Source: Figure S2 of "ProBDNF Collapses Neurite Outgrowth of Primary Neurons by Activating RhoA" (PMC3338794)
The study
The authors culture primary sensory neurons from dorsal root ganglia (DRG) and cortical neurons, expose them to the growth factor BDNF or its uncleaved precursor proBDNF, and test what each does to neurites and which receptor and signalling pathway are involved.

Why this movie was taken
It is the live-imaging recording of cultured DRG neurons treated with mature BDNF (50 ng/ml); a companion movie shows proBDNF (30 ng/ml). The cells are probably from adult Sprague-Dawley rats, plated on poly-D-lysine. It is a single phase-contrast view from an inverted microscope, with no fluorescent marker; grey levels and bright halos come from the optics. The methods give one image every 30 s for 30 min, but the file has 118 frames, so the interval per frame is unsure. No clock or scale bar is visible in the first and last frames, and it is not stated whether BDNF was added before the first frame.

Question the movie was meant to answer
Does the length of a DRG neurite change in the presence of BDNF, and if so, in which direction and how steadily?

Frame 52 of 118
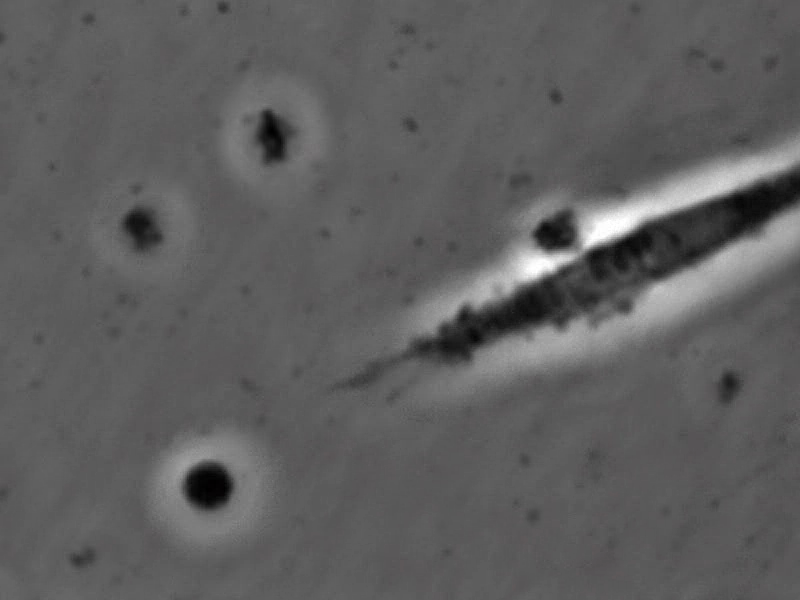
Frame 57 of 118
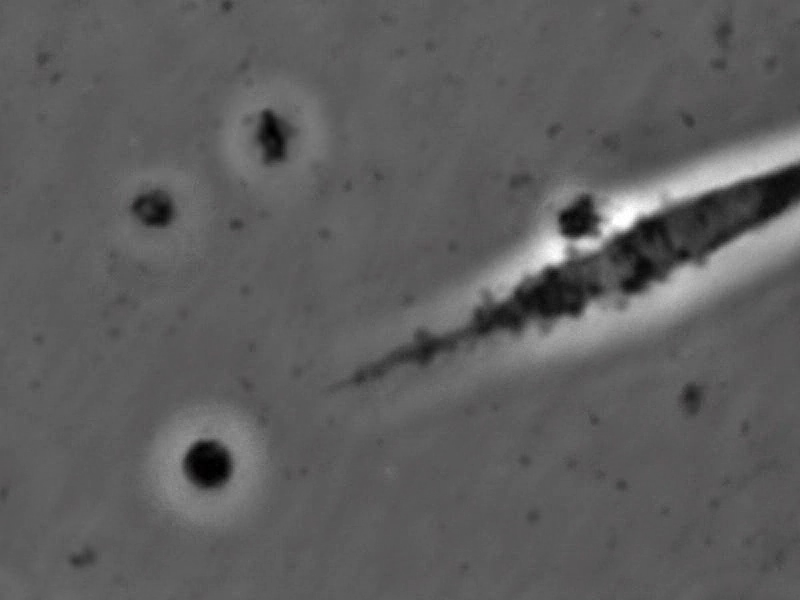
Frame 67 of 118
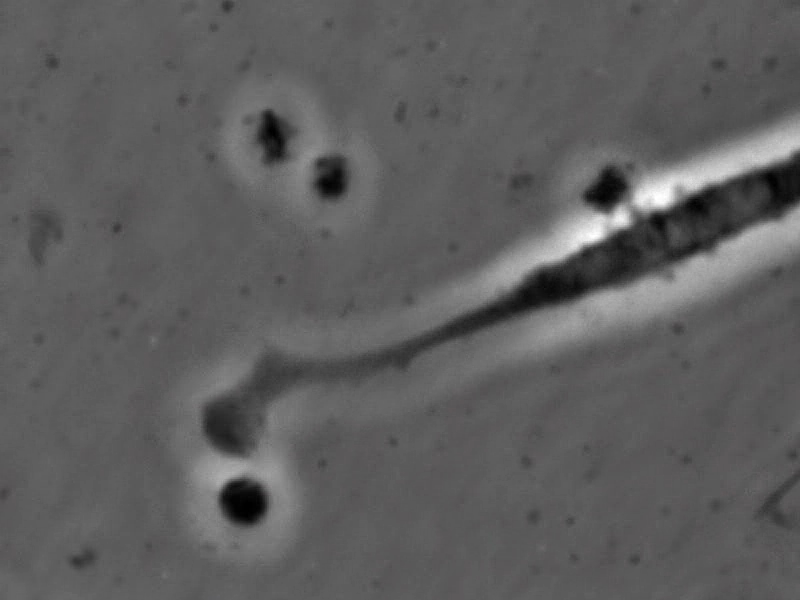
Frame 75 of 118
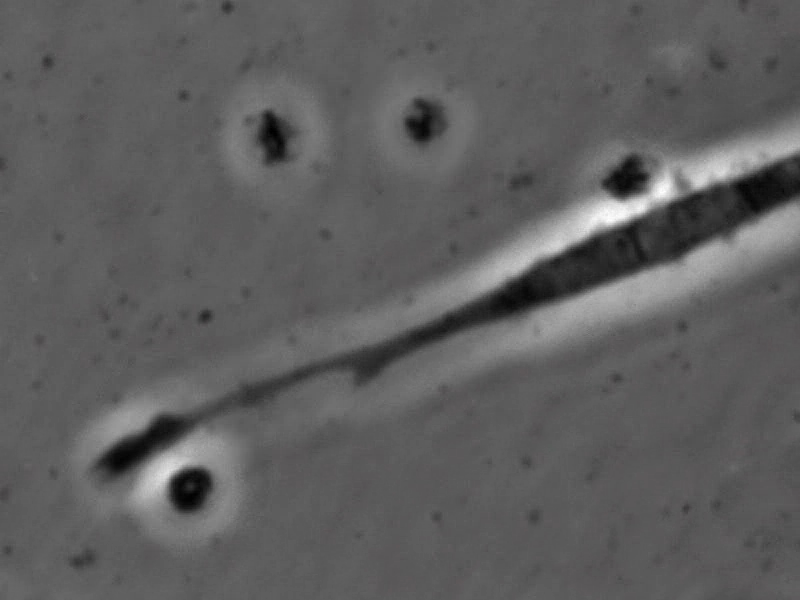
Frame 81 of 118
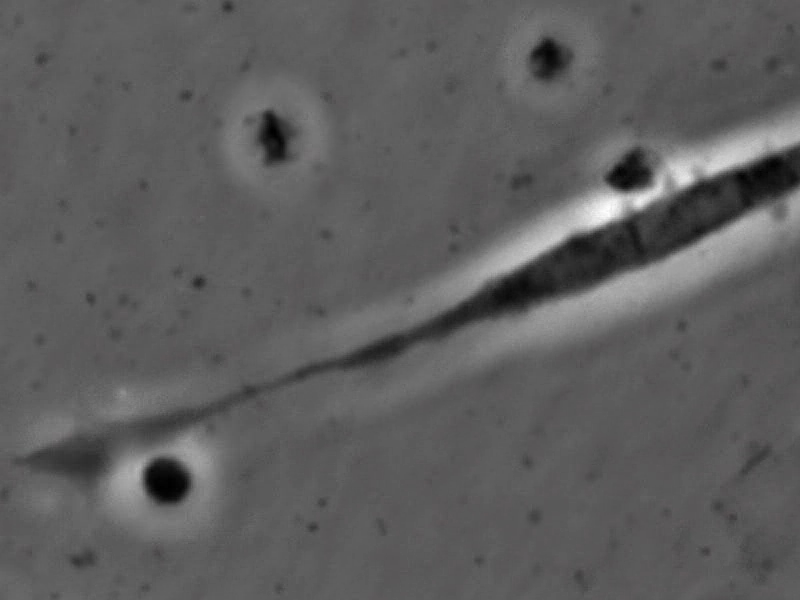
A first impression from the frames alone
Bleb clearance sweeps from the tip to the rear of the cell as outgrowth starts. Seen: at 57 blebs cover the spindle and the base of the process. At 61 the strand behind the tip is thin and smooth, with blebs starting at the spindle front. At 64-67 they are fewer and lie mainly over the spindle. At 71 they remain mostly on its rear half, and by 74-77 almost none are left. Bleb loss is therefore ordered in space and follows the tip's recovery. Established: actomyosin pressure and membrane-cortex attachment set whether a cell blebs. Inference: a relaxing or attachment-restoring signal, or tension from the newly gripping tip, may spread rearward from the growth cone, so the whole cell need not relax at once. The notes report that smoothing began near the tip, but not a front that reaches the cell's rear.

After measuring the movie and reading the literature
Surface bubbling shifts rearward, then stops tip-first
In one filmed cell from a rat sensory-ganglion culture, as its process began to grow again, the bubbling of the surface stopped first near the tip and then progressively farther back over about 20 frames, after the bubbling had first strengthened at the back; this was seen clearly once, and its cause is untested.

First, the limits. This is one cell and one clear event: of the two times blebbing stops in the movie, one shows a significant order. The only other movie has no comparable event. The cause cannot be tested here; that needs more cells, a reporter of myosin or tension, local inhibition at the tip, and an untreated control.

The cell is spindle-shaped with one process, from a rat dorsal root ganglion culture given BDNF. It may or may not be a neuron. Through the middle of the recording small blebs cover its surface. At frames 58-61 the tip spreads again and the shaft becomes thin and smooth. The first reader said the blebs then go in order from tip to rear.

The order is real in this event. I straightened the cell and scored bumps in the halo beside its outline. The stopping frame rises from about 57 at the shaft to 75-80 at the back of the visible spindle, about 18 pixels per frame (p = 0.002, for three detector settings and for the spindle alone). It survives shuffling in larger blocks (p = 0.004 and 0.006) and correction for movement of debris on the surface (p = 0.03).

Three measurements narrow the claim. The rear gained blebs first: on the lower edge activity there rose four- to fivefold between frames 45-51 and 58-62 before falling. So a zone of blebbing is displaced rearward and then dies out. Clearance is incomplete on the upper rear edge. And the shaft quiets no later than the tip re-spreads, so the tip need not be the source. Edge by edge, the upper edge (p = 0.06) and the debris-corrected tests (p = 0.065 and 0.33) fall short.

Focus does not explain it. Carriage of the surface contributes, since debris drifts back, but more slowly than the front, while a dark band inside the spindle moves toward the tip. I favour relief of cortical pressure, or regained membrane attachment, from the front backwards as the process re-attaches; this is inference.

The paper does not describe blebs in the passages I read. Fig. 1A crops out the spindle, and Fig. 5 shows fixed growth cones under proBDNF. The nearest known result is that blebbing ends when stem cells attach to laminin. What is left as new is the order along one elongated cell, seen once.

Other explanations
1. Surface carried rearward with its blebs: about 0.2 as main cause. For: debris on the upper edge moves about 100 px rearward over frames 51-88 and blebs lag 2-6 px/frame rearward on the upper edge; the rear gains blebs. Against: the front moves about 18 px/frame, faster than the debris; order survives in the debris frame when edges are pooled (p = 0.03), though not edge by edge; the internal band moves the other way.
2. Geometry (thin shaft smooths as the spindle front withdraws): explains the first part; about 0.1 for the whole, since the later sweep crosses a spindle of little-changed width.
3. Signal from the recovered tip (the first reader's view): about 0.2; timing fits the spindle but not clearly the shaft.
4. General decline that only looks ordered: about 0.05 on the permutation tests, higher (about 0.15) if one allows that the rear simply began blebbing later and so stopped later.
5. Focus or imaging artefact: about 0.03.
6. BDNF-specific effect: cannot be judged; no untreated movie, addition time unstated.

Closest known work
Nearest: PMC6414319 (opened at passages). Same: dynamic blebbing stops as cells attach and spread, through laminin-integrin-FAK. Differs: stem cells, timed per whole cell; no spatial order in the passages read. Left as new: the order of stopping along one elongated cell, n = 1.
PMC11790904 (opened at passages): leading-process extension raises membrane tension and activates myosin at the soma rear. Same: process extension linked to rear contractility, which could even fit the early rise of rear blebs. Differs: no blebs, migrating olfactory interneurons.
PMC4549648 (opened at passages): Cdc42 waves run from growth-cone edge to centre; RhoA does not wave. Growth cone only.
PMC3522601 (opened at passages): Schwann-cell leading front and myosin polarity; relevant because this spindle could be a Schwann cell. No blebs in the passages read.
PMC10329692 (opened at passages): neuronal lines recover from blebbing after stress; no spatial order in the passages read.
PMC4179426 (opened): only drug-name hits for 'bleb'.
PMC10778383 and PMC5741660 (not opened, search abstracts only): vimentin distribution and bleb sites; base-to-tip actin waves.

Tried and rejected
Threshold outline-roughness kymograph: confounded by debris and mask breaks; replaced by the halo-bump detector. First focus window: a floater crossed it; replaced. Bleb onset and the first clearance as further waves: tip-first to the eye, not significant, one fit of reversed sign; dropped. Lower-edge bleb lag at 50-62 hit its search limit (30 px, r = 0.22); discarded. Statement from my first draft that blebs simply clear: narrowed, because the rear first gains blebs. Statement that the internal band hardly moves: corrected after tracking, it moves about 45 px tipward. Frame interval: Fig. 1A does not settle 15 versus 30 s.

